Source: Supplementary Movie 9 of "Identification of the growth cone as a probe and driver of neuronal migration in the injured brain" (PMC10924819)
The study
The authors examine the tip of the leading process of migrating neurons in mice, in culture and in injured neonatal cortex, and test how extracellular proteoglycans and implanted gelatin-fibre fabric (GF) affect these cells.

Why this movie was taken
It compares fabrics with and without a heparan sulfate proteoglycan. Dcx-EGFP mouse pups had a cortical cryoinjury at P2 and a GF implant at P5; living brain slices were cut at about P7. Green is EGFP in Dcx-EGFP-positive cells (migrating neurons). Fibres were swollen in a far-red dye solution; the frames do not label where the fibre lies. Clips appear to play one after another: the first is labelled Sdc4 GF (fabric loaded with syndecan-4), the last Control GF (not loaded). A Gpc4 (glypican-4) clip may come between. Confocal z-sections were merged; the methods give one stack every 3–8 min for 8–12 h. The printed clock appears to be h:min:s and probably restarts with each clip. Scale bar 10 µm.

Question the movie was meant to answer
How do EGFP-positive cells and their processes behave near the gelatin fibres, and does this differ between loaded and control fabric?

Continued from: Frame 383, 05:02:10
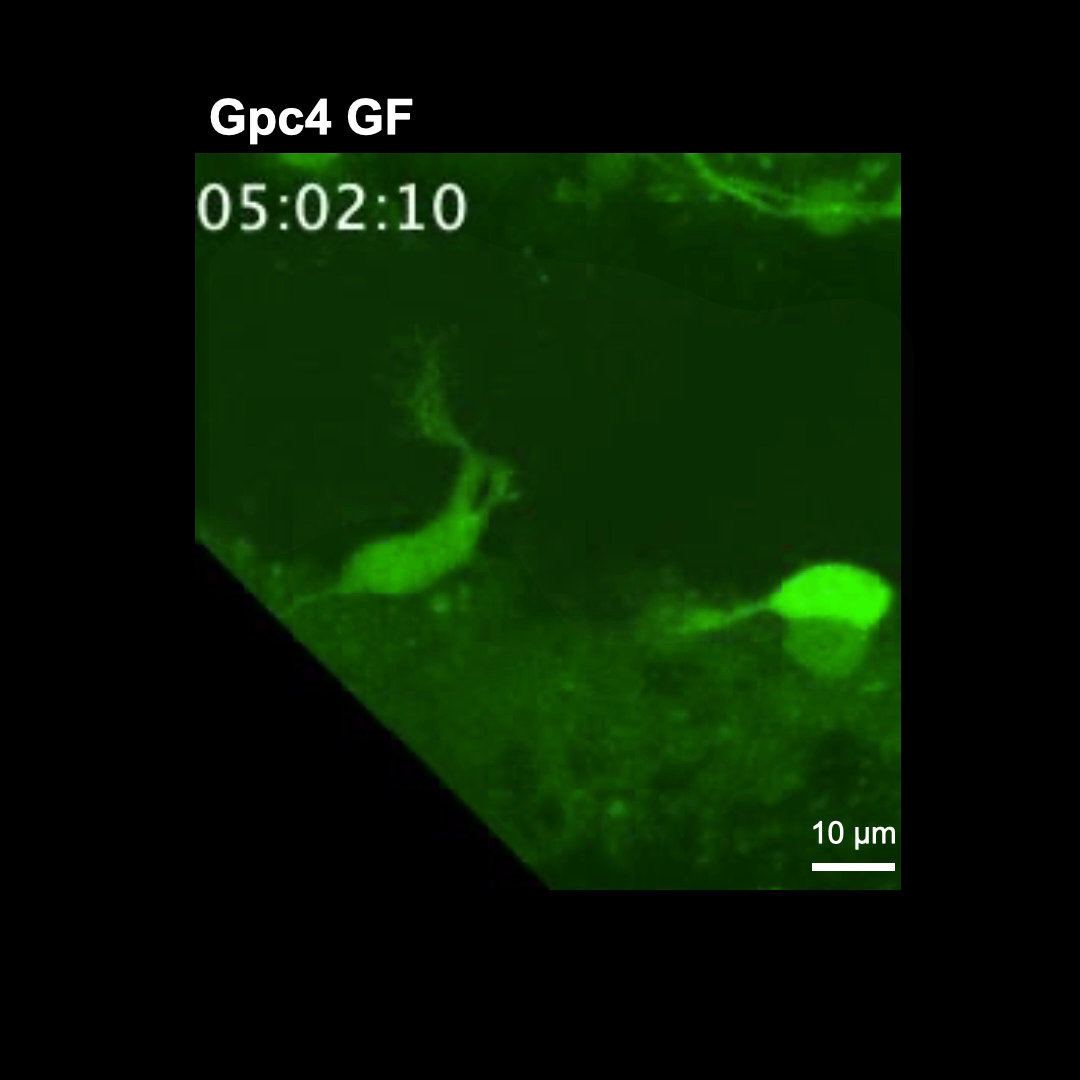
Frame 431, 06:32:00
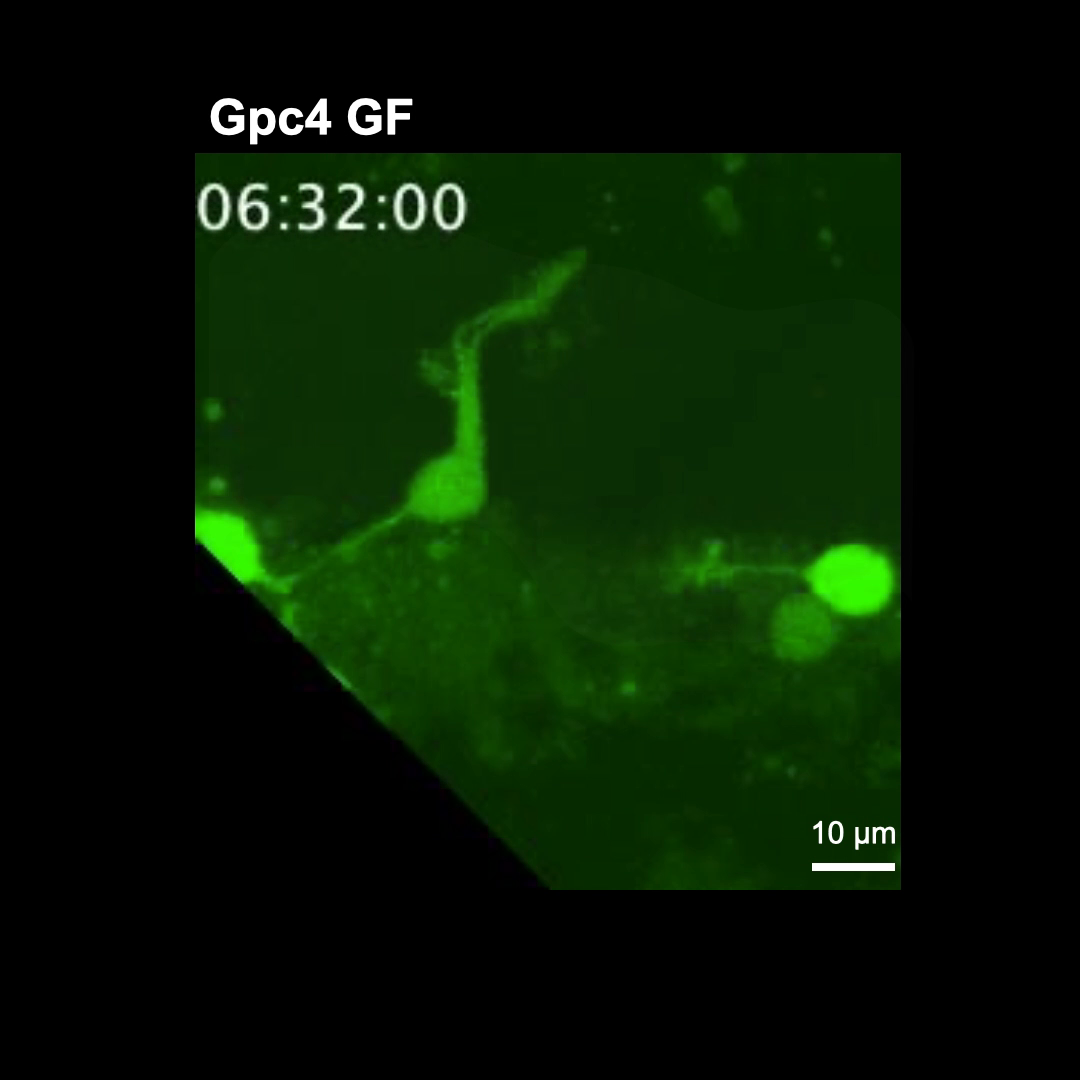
The neuron at the presumed glypican-4 fibre keeps stepping forward: its soma comes to lie over the fibre while it re-steers its leading process. Its short branch is absorbed by 05:26, supporting the branch-selection reading. The surviving branch shortens to about 20 µm by 05:43 as cytoplasm and soma crowd into its base, then lengthens to roughly 35 µm by 06:32. Most growth follows 05:59, when the tip turns sharply and reaches the fibre's far margin. A frayed tuft left at the bend suggests that part of the old growth cone is being abandoned while microtubules fill the new path. The soma, mostly outside the shaded fibre at 05:02, is mostly inside it at 06:32. It shifts about 10 µm, but nearby tissue slides some 5–7 µm against the fixed shading, so at most about half is true translocation. Its trailing process leads back to another bright cell that enters at the field's edge by 05:51, perhaps a follower.

The bright neuron withdraws its process by 05:26, when a probe appears on the tissue side, although that could belong to the dim cell. By 05:43 the probe is gone. The neuron then regrows a process of about 15 µm along the fibre margin, ending in fine, filopodium-like projections. Repeated return to this route fits a permissive edge, but without translocation.

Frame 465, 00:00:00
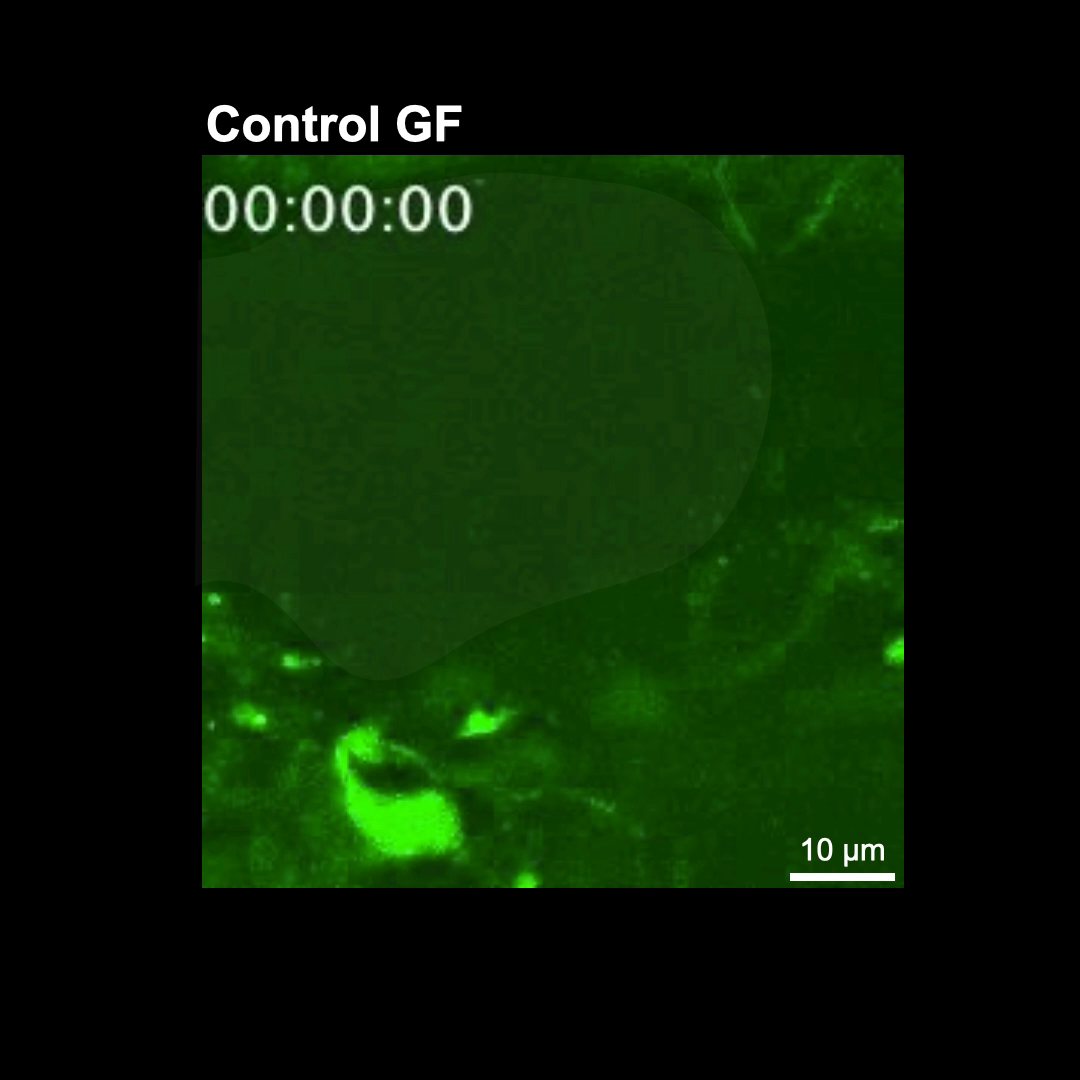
The movie now moves to unloaded gelatin fabric, with different cells, so this is a baseline for asking whether neurons approach a fibre that lacks added heparan sulfate proteoglycan. The glypican-4 clip ended without further change, its neuron's leading process still extended over the presumed fibre.

Here the fibre is probably the broad, smooth-edged region, over 50 µm across where visible, and no EGFP-positive process clearly enters it. The clearest neuron has a soma about 10 µm long in the tissue and a short, thick process, probably its leading process, ending in a swollen tip roughly 4–5 µm from the fibre margin. A fine strand curves back from that tip, and together they enclose a dark oval, perhaps an unlabelled cell or small vessel that the neuron is wrapping around. Smaller bright pieces nearby could be process fragments or partly sampled cells.

One time point cannot show avoidance: the tip may be stalled, arriving or turning away.

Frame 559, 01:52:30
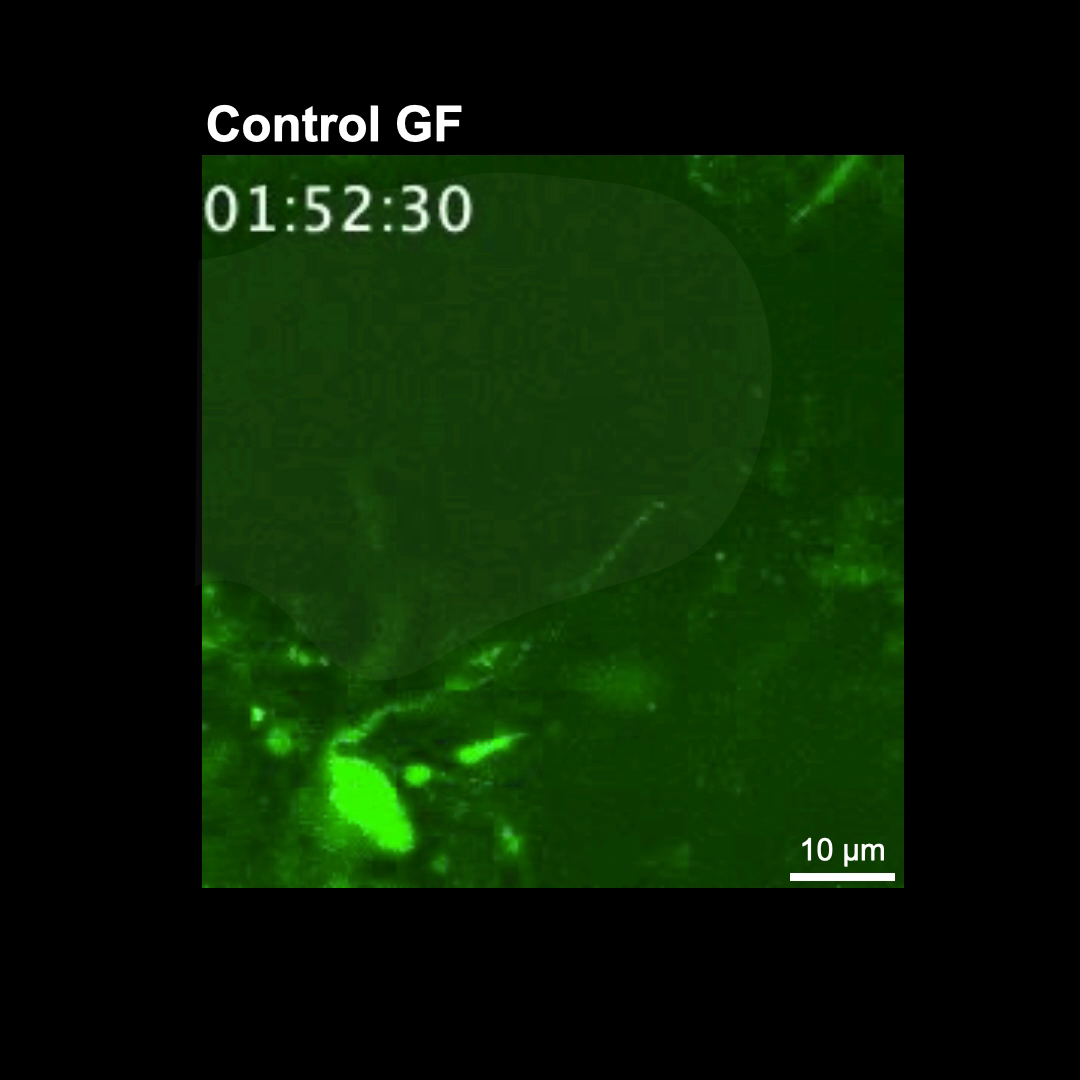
The neuron beside the control fibre straightens and redirects its leading process, which extends over the unloaded gelatin, so lack of loaded proteoglycan does not prevent approach. A faint process with its tip near the fibre margin appears at 00:30, about 14 µm from the neck of the soma. It carries a broad growth cone and touches the margin at 01:00, has its tip over the fibre by 01:07, and is about 34–36 µm long by 01:22. That is above 20 µm/h, as fast as in the loaded clips. The tip then gains only a few micrometres in 30 min and thins, while the shaft turns wavy and swells midway, suggesting lost traction or slack. In this merged stack, the tip could lie above or below the gelatin.

By 01:45 a second, much dimmer protrusion rises over the fibre from near the neck of the same soma, so more than one exploration may be under way.

The soma becomes spindle-shaped and fills the neck as its rear draws in, probably early actomyosin-driven movement, though net displacement is only 3–4 µm. The dark oval closes and the curled strand disappears, so lasting wrapping looks unlikely. Across the fibre, a process present at the start withdraws from view by 01:22.

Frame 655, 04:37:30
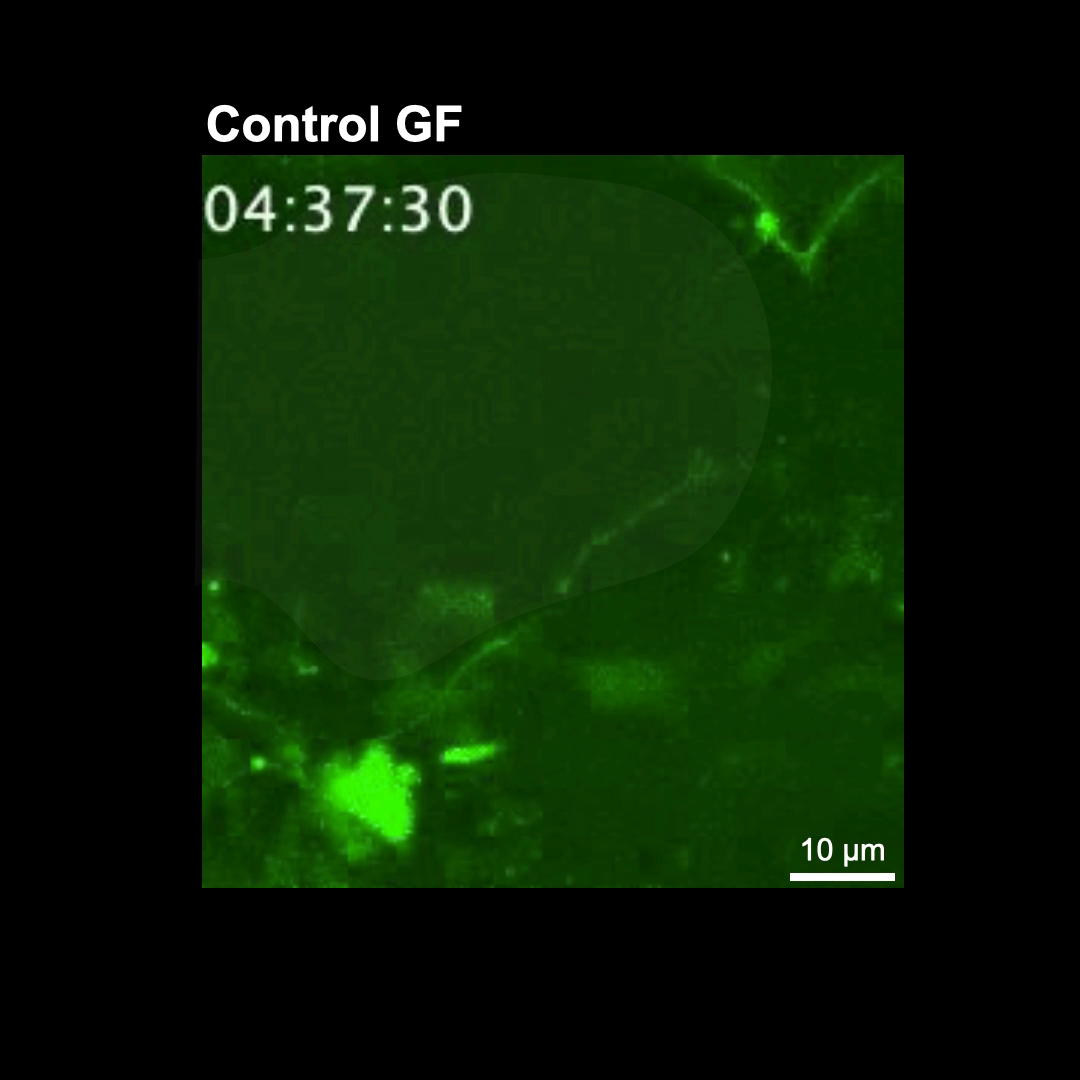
Beside the control fibre a second, broad process now opens over the gelatin and is then pulled back, while the first explores more than it progresses. The dim protrusion from near the bright soma's neck spreads by 02:15 into a fan reaching about 12 µm past the margin, with a cap about 10 µm wide on a stalk. This looks like an out-of-focus growth cone, although its owner is unclear. It holds until about 04:15; then the stalk fades, the cap shrinks toward the margin, and a dim body is left in the tissue by 04:37.

The first process gains a side branch by 02:15, which runs into the fan's rim and may belong to either. Its main tip fades and seems to draw back by up to 10 µm by 02:45, regains its old position around 03:07–03:15, and makes most of its further advance in one spurt at about 04:30. Net gain is about 6 µm in 2 h 45 min, far below the earlier speed. Weak adhesion that lets actin retrograde flow offset protrusion would explain both behaviours, but so few processes cannot establish a surface effect.

The soma merges with the small neighbouring body, then becomes lobed, without translocating. By 03:37 the first process lines up with a faint strand beyond the soma, so it may belong to another cell passing over it.

Across the fibre, a process regrows about 10 µm and by 04:15 meets a second strand at a V-shaped junction, perhaps using it as a guide; a faint side branch points onto the fibre.

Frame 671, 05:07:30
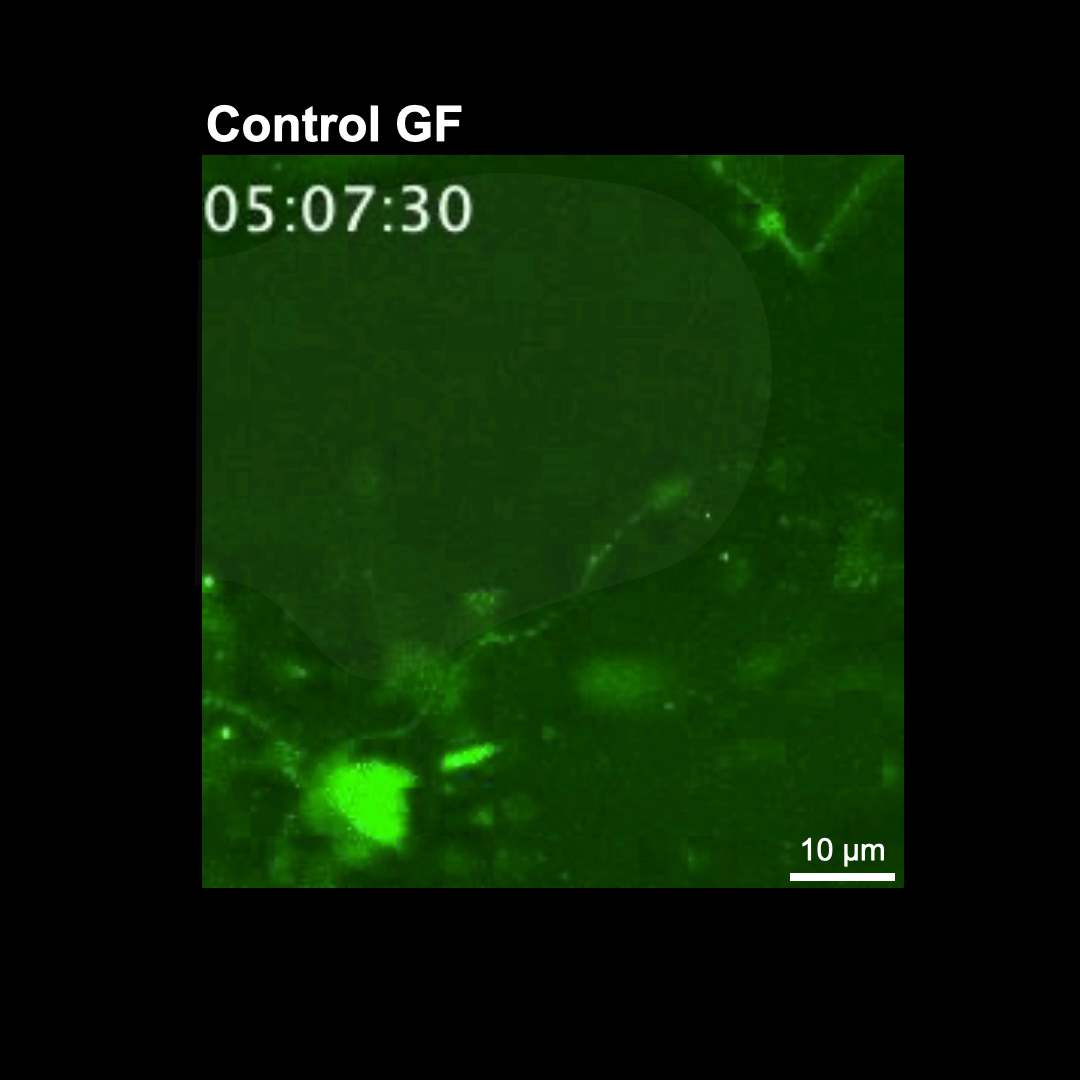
Both explorations of the control fibre now lose ground. The first process's tip gives back about 4 µm, most of what it had gained in the previous half hour: it holds until 04:52, sits further back over the presumed fibre by 05:00, and by 05:07 its frayed end has become a smooth, rounded swelling. Probably its filopodia let go or folded in, so actin retrograde flow and actomyosin tension outweighed protrusion. The shaft also turns wavy at the fibre margin and bows near the soma, consistent with slack after lost traction. The broad, dim process shrinks too: its cap narrows to a few micrometres at the margin while the dim body at its base brightens on the tissue side, as if its contents were drawing back. Focus could exaggerate either withdrawal. This fits weak grip on unloaded gelatin, but loaded-fabric neurons also paused and shortened.

The bright soma smooths its lobes by 04:52 without translocating. The bowed process now skirts its upper edge toward the strand beyond, strengthening the view that it belongs to another cell. Across the fibre, the V-shaped junction holds its position, so that process is not advancing for now.

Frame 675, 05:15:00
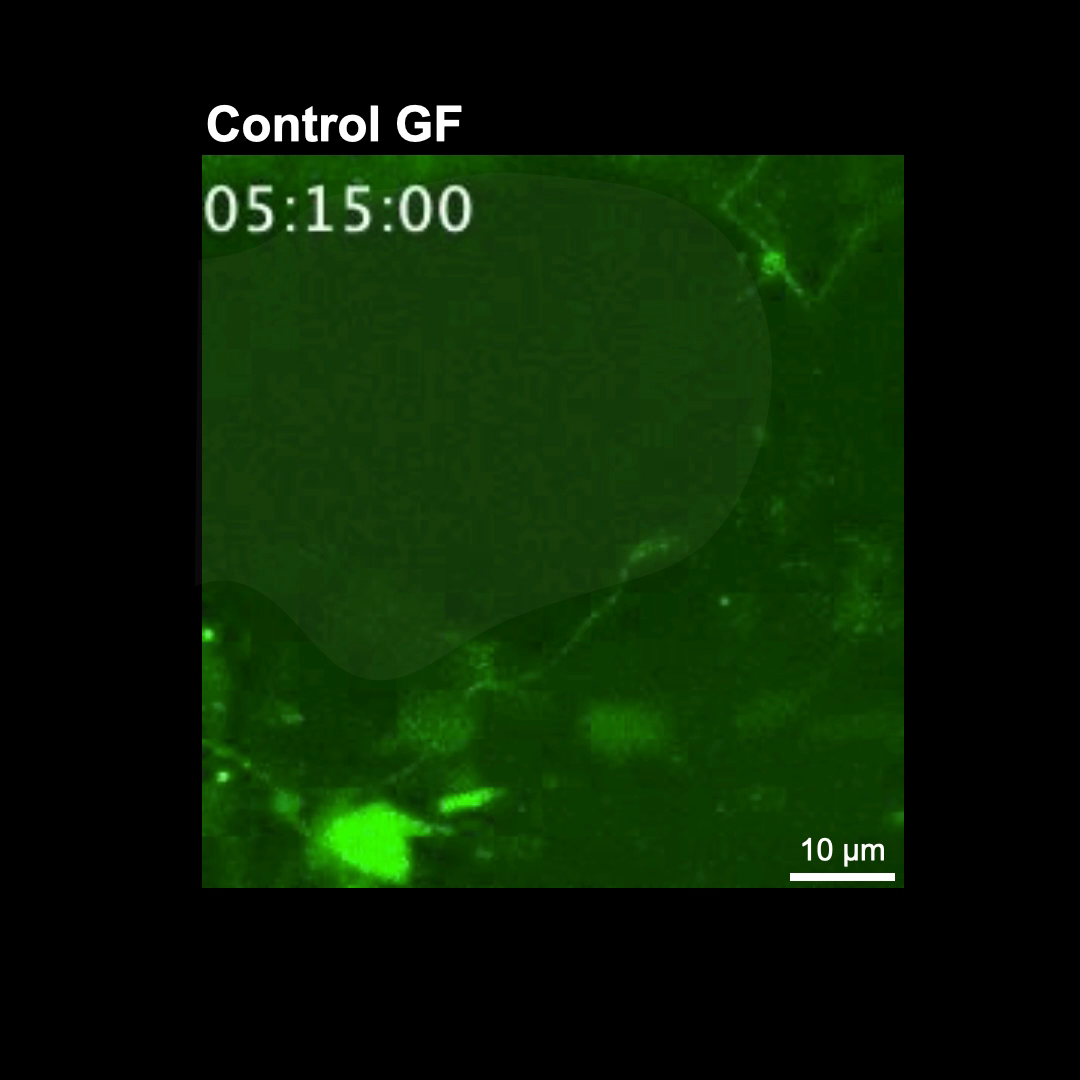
The leading process beside the control fibre does not regain its lost ground: relative to neighbouring specks its tip sits at most about 1 µm further back, within the uncertainty. The rounded end becomes a thin, curved hook, probably because a weakly held growth cone is folding or being remodelled by actin, though a focus change could produce the same shape. Near the bright soma, the bowed stretch looks fainter and straighter, which could mean slack being taken up.

The bright soma puts out a narrow, roughly 3–4 µm projection along the tissue rather than toward the gelatin, probably a new exploratory probe, without translocating.

Cells, specks and the V-shaped junction all shift together by about 4 µm while the fibre shading stays fixed, so this is tissue or stage drift, not migration or retraction. The dim body and the remnant of the broad process move with them, so their apparent departure from the fibre in this step is also drift.

